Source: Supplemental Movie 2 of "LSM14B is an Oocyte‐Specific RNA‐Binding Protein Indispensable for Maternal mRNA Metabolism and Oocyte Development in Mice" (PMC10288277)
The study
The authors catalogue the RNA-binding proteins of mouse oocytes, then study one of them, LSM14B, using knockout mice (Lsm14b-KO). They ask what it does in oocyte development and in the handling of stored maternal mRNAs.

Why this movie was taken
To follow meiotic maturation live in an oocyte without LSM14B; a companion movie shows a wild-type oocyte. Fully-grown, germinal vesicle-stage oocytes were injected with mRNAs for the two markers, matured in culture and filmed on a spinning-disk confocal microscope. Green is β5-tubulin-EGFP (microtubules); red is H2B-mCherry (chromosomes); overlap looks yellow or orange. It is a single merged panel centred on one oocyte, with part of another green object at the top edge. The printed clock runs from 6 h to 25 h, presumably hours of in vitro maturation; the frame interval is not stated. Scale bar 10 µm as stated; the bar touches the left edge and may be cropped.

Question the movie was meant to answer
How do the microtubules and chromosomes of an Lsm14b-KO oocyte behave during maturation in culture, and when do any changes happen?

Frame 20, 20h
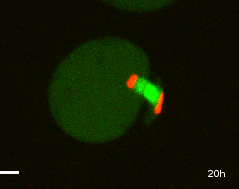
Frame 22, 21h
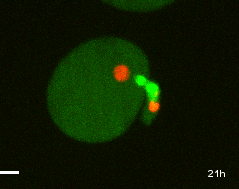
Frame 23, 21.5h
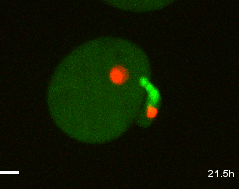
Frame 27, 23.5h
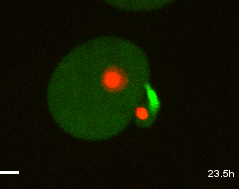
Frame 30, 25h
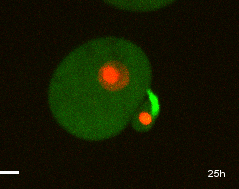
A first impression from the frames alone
A dense H2B core of nearly constant size sits off-centre, usually on the side away from the midzone, while a dim zone grows around it. Seen: from 21.5 h a bright core and a dimmer crescent are distinct. The core changes little while the dim zone enlarges. The wider dim side mostly faces the midzone and polar body, clearly at 21.5, 22.5, 23 and 25 h, although the core is nearly central at 24 h. Inference: chromatin stays clumped while nucleoplasm with free H2B-mCherry accumulates, perhaps by import from the injected mRNA. The repeated orientation could mean that envelope expansion or chromatin tethering is polarized by the former spindle axis. Uniform decondensation would not predict a stable core.

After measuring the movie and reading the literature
Bright spot matches the new nucleus's nucleolus body
In two of two filmed mouse egg cells lacking LSM14B, the nucleus that wrongly forms after the first division has a bright, off-centre histone-marker spot at the place where bright field shows a round body like the one that precedes a nucleolus, but only one of the two has the spot on the side away from the polar body.

What is missing comes first: no DNA dye or nucleolar marker was imaged in this live cell, the bright core is saturated, and this oocyte has no printed bright field between 20 and 25 h.

Normally a mouse oocyte goes straight from its first division into a second spindle; the one wild-type movie does this and makes no nucleus. The Lsm14b-knockout oocyte divides late, and its remaining chromosomes form a nucleus. The first reader saw a bright H2B core in a growing dim zone, mostly on the side away from the old spindle midzone.

The two zones are real in 8 of 8 frames from 21.5 h. The whole body grows from 20.4 to 30.8 pixels across, the core from 12.0 to about 15, most of that before 22 h. The offset, 1.2 to 3.5 pixels, barely depends on threshold. But the core is 89-100% saturated, its fitted diameter scatters, and at 21 h there is none.

What the core is can be partly read from Figure S2B, where this oocyte is 'KO2'. In 2 of 2 filmed knockout oocytes at 25 h, a round refractile sphere lies nearer the red core than the nucleus centre (hand-read, small margin in KO2). In KO1 the sphere is visible from about 17.5 h. Stained mutant eggs show DNA threads across the nucleus and a large DNA-poor sphere with a DNA rim: one sphere in 2 of 3 panels, three in the other. That is how nucleolus precursor bodies look in mouse pronuclei. I infer, at about 80%, that the core marks such a body in these two cells, with H2B in it or around it. Undecondensed chromatin (about 15%) remains possible: a solid bright core is not what a DNA-poor sphere predicts unless H2B enters it, and the stained eggs are other cells. Overexpressed H2B enters nucleoli in about 40% of cells of one tumour line.

The polarity idea fails its simplest test. The dim side faces the midbody in 1 of 4 knockout oocytes: this one. In KO1 and two fixed eggs it points about 114, 152 and 75 degrees away (2D). Eight frames of one nucleus are one position, not eight pieces of evidence.

The paper prints the pattern; the passages I read do not discuss it. Pronucleus formation without LSM14B is reported here and independently, and single large precursor bodies are known. What remains is a caution that bright H2B-mCherry here may not mean condensed DNA. A DNA dye and an unsaturated stack through the same nucleus would settle it.

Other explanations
1. Clumped chromatin that has not decondensed, with free H2B filling the nucleoplasm (first reader): about 15%; it could also coexist with an NPB. For: H2B marks chromatin, the polar-body chromatin stays compact, and the solid bright core is not what a DNA-poor sphere with a thin rim would predict unless H2B enters it. Against: 0 of 3 fixed KO nuclei show a solid DNA clump; the core overlies a refractile body in 2 of 2; 21 h shows no core. The fixed eggs are other cells at unstated times. Needed test, DNA dye in the same cell, cannot be run. Its second half, import of new H2B, is plausible: displayed integrated red rises from 51,600 to about 96,000 over frames 23-30, clipped, against 24,500 to 31,400 in the polar body.
2. Envelope expansion or chromatin tethering polarized by the old spindle axis: under 5%. For: dim side within 54 deg of the midzone in 8 of 8 frames of this oocyte. Against: 3 of 3 other KO oocytes point 75-152 deg from the midbody, all 2D.
3. Pure display artefact: under 5%. Saturation sharpens the core, but two levels are in the raw pixels (25 h: about 100 in the dim zone, 255 in the core), and the offset does not depend on threshold.
4. Focus or drift: may explain the 21 h dip and changes in offset direction, not steady growth over 3.5 h.

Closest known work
Nearest: PMC6101414 (opened in passages): live mouse embryos with EGFP-NPM2 and H2B-mCherry; small NPBs fuse into one large NPB per pronucleus. Same structure and marker, but ICSI/SCNT embryos; passages read do not say H2B fills the NPB. Left as new: at most bright H2B-mCherry at the NPB of a pronucleus formed after meiosis I.
PMC10288277 (source; passages and figures opened): same oocyte and pronucleus; core not discussed in what I read.
PMC10425512 (opened in passages): independent Lsm14b-KO mouse; pronucleus with decondensed chromatin after the first polar body. Same event; no core and halo in passages read.
PMC8321678 and PMC7348780 (opened in passages): heterochromatin ring around the NPB in mouse zygotes; the former used Triton X-100 to remove free nucleoplasmic histones. No orientation data seen.
PMC6165600 (opened in passages): overexpressed H2B-ECFP enters the nucleolus in about 40% of DLD1 cells, so about 60% do not; somatic tumour cells.
PMC5440048 (opened in passages): eGFP-H2B mRNA in zygote pronuclei, nucleoli marked; nucleolar signal not stated in the passages. If dark there, it would count against H2B inside the NPB.
PMC11065130 (opened in passages): NPM2 is a nucleolar component needed for nucleolar structure in oocytes.
PMC4997359 (abstract from search only): nucleoplasmin binds H2A-H2B tightly.

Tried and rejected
Two-disc model with clipping: offset stable in frames 23-30, core diameter unstable; frame 22 gave no meaningful core. Green channel as an unsaturated proxy for the core: core and ring green nearly equal the cytoplasm from about frame 25, so no usable bleed-through. Tubulin exclusion to outline the nucleus: no clear dark disc (inside 45.9 vs 47.5 outside at frame 25; 64.3 vs 66.8 at frame 30, a slight dip). Polar-body red as a gain reference: rises about 28% from frame 23 to 30, so part of the nuclear rise may be gain or new H2B. Nuclear motion as the cause of the offset: about 2 px per step or less after frame 26, while the offset persists. Statistics on eight angles from one nucleus not attempted. Script access to the figure for registration failed: a check returned nothing; hand-read angles were recomputed in a check. Core and refractile-sphere sizes were compared only by eye.

